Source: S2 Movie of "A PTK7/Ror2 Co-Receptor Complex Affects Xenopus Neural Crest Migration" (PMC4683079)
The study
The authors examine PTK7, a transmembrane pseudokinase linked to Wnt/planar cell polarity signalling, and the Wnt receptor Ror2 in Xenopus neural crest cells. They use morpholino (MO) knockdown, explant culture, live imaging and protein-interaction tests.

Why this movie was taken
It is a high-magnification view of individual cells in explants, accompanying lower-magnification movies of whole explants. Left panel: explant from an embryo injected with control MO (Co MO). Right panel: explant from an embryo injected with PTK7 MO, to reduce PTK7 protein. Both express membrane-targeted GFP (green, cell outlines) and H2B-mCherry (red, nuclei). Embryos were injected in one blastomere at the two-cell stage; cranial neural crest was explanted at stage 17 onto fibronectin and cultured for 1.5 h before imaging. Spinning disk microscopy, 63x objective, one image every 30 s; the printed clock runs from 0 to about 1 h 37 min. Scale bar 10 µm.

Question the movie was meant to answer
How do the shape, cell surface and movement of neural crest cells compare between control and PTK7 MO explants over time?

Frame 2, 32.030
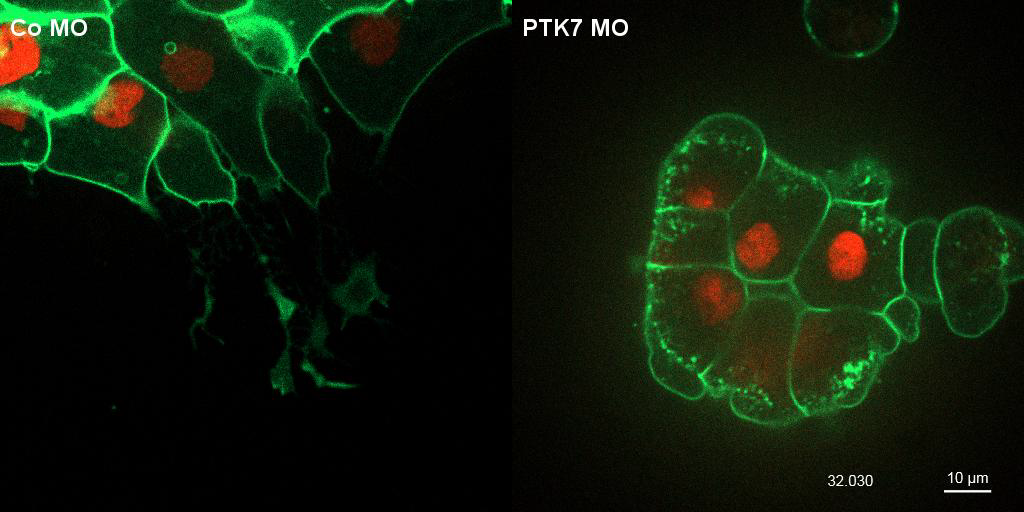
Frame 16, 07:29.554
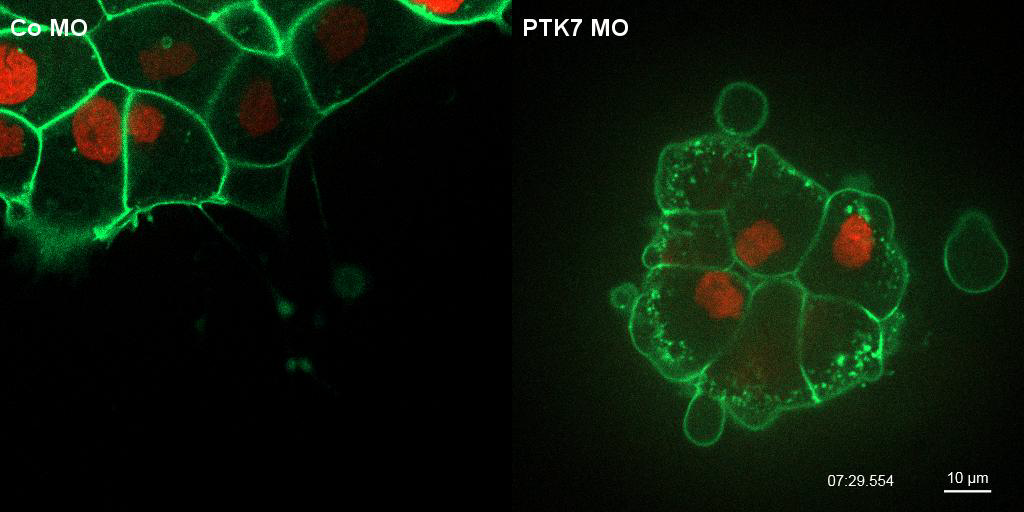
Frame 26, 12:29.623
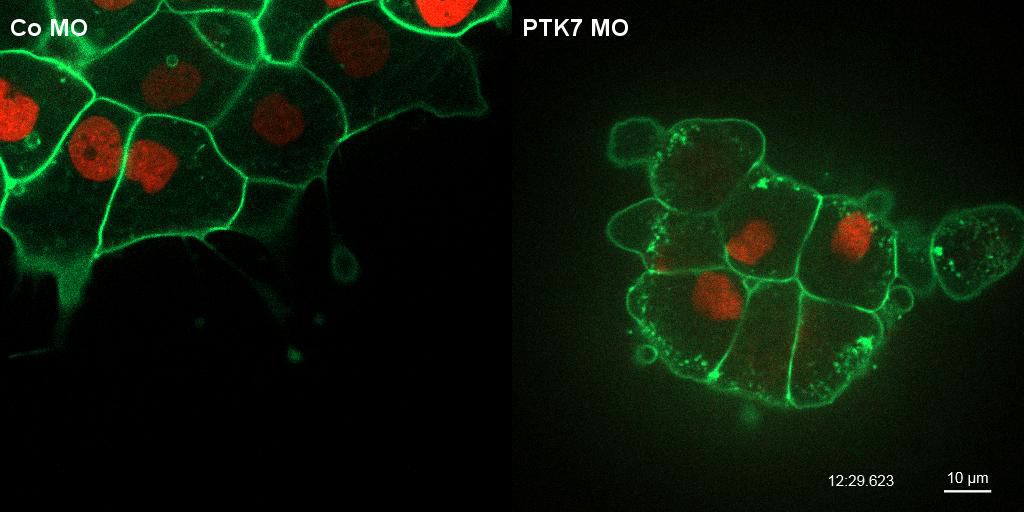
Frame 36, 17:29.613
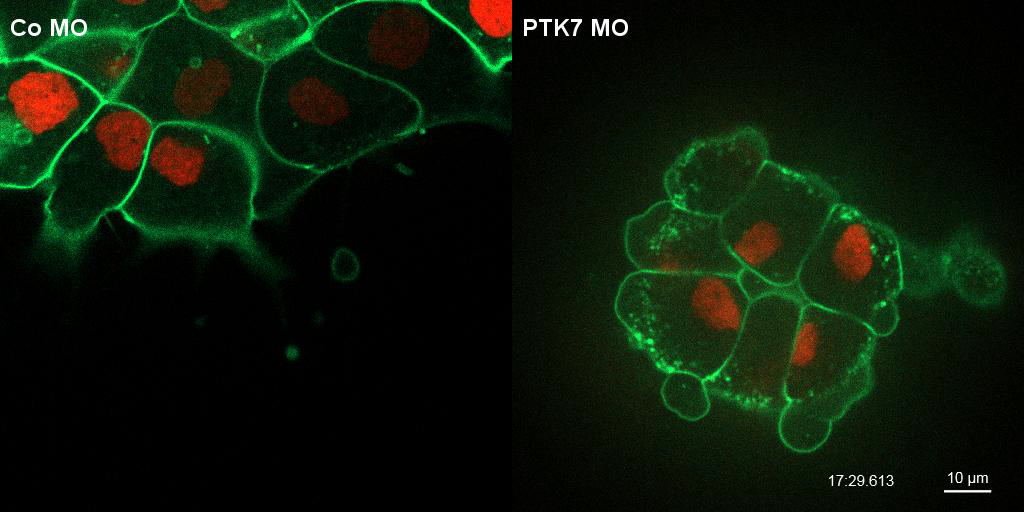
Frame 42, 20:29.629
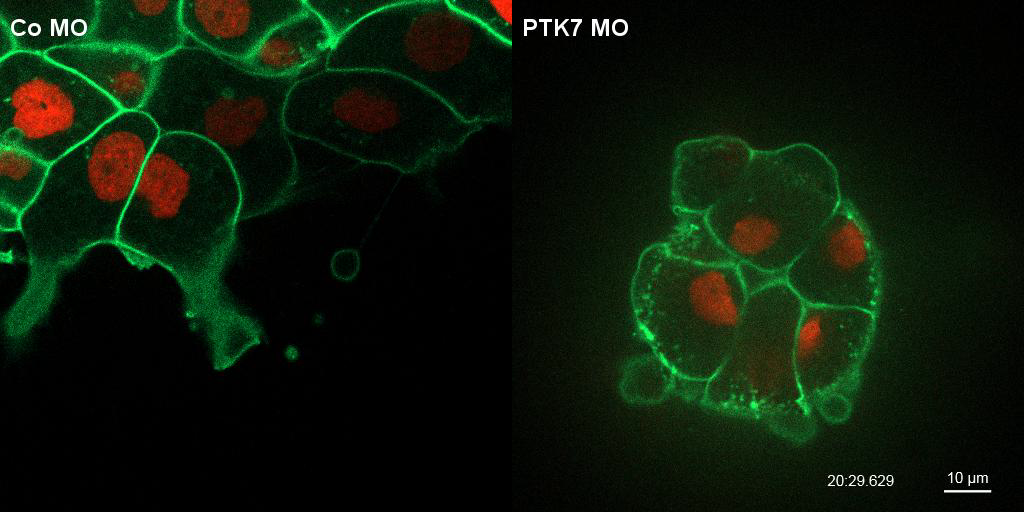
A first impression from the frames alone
Torn protrusion remnants round up into discrete rings over minutes. Seen: a flat, polygonal piece left by the first recoil (frame 2) is a tethered closed ring by about 11-13 min (frames 23-28) and a rounder free ring by 16.5 min (frame 34). A separate remnant left by a retracting spike is hazy at about 75 min (frame 152), compact by 83.5 min (frame 168) and ring-like and brighter by the end, while older remnants nearby change much less, so a global focus shift explains this poorly. Known: migrating cells can leave migrasomes on retraction fibres, and torn fragments can reseal. Inference: two independent cases suggest a regular maturation of abandoned membrane. Some rings look large for migrasomes, so more than one kind of remnant may be present.

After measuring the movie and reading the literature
Torn-off cell pieces round into hollow balls
In one control frog neural crest explant, pieces left behind when the cell front pulled back drew together into compact bodies within minutes, and the largest became a hollow ball about 7 micrometres wide; the later 'ring' look of the small ones depends on the focal plane.

Cells that pull back quickly can leave parts of themselves on the dish. In this control explant the front recoils in the first 32 s of imaging and leaves branched fibres and flat patches. Two checks speak against reading the movie at face value. First, focus jumps between frames 7 and 8, so the early polygon and the later ring were seen at different heights. Second, Fig 3D at '90 min', which best matches frames near 170, shows small remnants as hollow rings while the movie shows most of the same ones as filled dots. For small remnants, being a ring is therefore partly a matter of plane, not age.

What remains? Four pieces can be followed from deposit in comparable focus: A, C, E and F. All four become compact (4 of 4). Only A, the largest, becomes a lasting resolved ring (1 of 4); E does so intermittently. For A I compared early and late frames in which a neighbouring remnant was equally bright. Its centre was fuller early in all 29 pairs, using three neighbours. The pairs are not independent, and two neighbours were still settling, but focus alone is an unlikely account. A's area stays near 37-41 um2 during frames 14-51, while its in-plane signal falls about 20% up to frame 34.

The reader's second case, F, tightens mainly within four minutes (frames 147-155) while older neighbours do not rise. Its later gain (x2.10) is largely shared with older G (x1.88) and H (x1.85), so the argument that neighbours changed much less fails. A was also not free at frame 34; a thin tether persists to about frame 63.

At frames 64-72 an advancing edge flattens A and the ring vanishes. When the edge withdraws, nothing is seen there. Uptake is possible, but fusion, engulfment and movement out of plane cannot be told apart, and this is one event.

The cause was not tested: there is no z-stack and no cytoplasm, actin or tetraspanin label. A is larger and faster than the usual migrasome; a resealed cell fragment is the likelier identity. The 2-3.5 um bodies may be migrasome-like. Light-triggered recoil may have made A.

Movies S1 and S3 are too coarse. The paper shows the rings in Fig 3D without comment in the passages found. Chick neural crest is already known to leave vesicles on retraction fibres and to take one up. What is left as new is one large Xenopus fragment seen rounding: a modest addition.

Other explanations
(1) Focus alone: about 12% for A, about 70% for the late ring-like look of the small remnants including F. For: jump at 7-8, shared drift, Fig 3D rings where the movie shows dots. Against for A: 29 of 29 matched pairs, but the reference remnants were partly settling. Against for the first minutes of E and F: neighbours change much less. (2) Migrasomes: about 10% for A (too large, starts as a flat sheet, minutes not hours), about 45% for the 2-3.5 um bodies (size, place on fibres, known in chick neural crest); no marker. (3) Debris from dying cells: about 5%; A, C, E and F are seen coming from retracting protrusions. (4) Recoil provoked by light or handling: about 40% for A's tear, which falls in the first 32 s of imaging (frame difference 18.7 against about 8); not exclusive, and C, E, F are later. (5) A's end: fusion, engulfment, or being carried out of plane cannot be separated.

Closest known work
Nearest: PMC9270958 (opened by passages): chick cranial neural crest cells leave branching retraction fibres carrying 0.3-2 um vesicles positive for migrasome stains, and cells take one up in a time lapse. Same: cranial neural crest, round bodies on fibres, uptake. Left as new: Xenopus, one much larger (about 7 um) piece seen going from flat sheet to hollow ball and then lost at an advancing edge (n = 1). PMC11473597 (opened): migrasomes 0.5-3 um, hours to form; retractosomes 50-250 nm, minutes. PMC9950420 (opened): membrane-tension swelling of retraction fibres, then tetraspanin stabilisation; may fit the small bodies. PMC5589415 (opened): Xenopus gastrula endoderm resorbs trailing membrane by macropinocytosis; no substrate fragment in the passages read. PMC8431534 (opened): Ptk7 follow-up, no remnants in the passages returned. PMC12376581, PMC4552846 (abstracts only): nucleus-free cell fragments in other settings.

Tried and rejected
First track of A began at a wrong coordinate, redone in a check. G was mis-centred in a check, redone in a check. My earlier centre/rim value of 1.1 at frame 20 was wrong (1.30) and the fall is not smooth before frame 22. I earlier counted a bulb at frames 94-101 as another torn piece; its detachment is not clear, so it is dropped. Late ring formation in F rejected as mostly focus. Focus-only for A tested by matched neighbour brightness and not supported. S1 and S3 were too coarse. PTK7 MO panel remnants were not counted, so no control-versus-morphant claim is made.

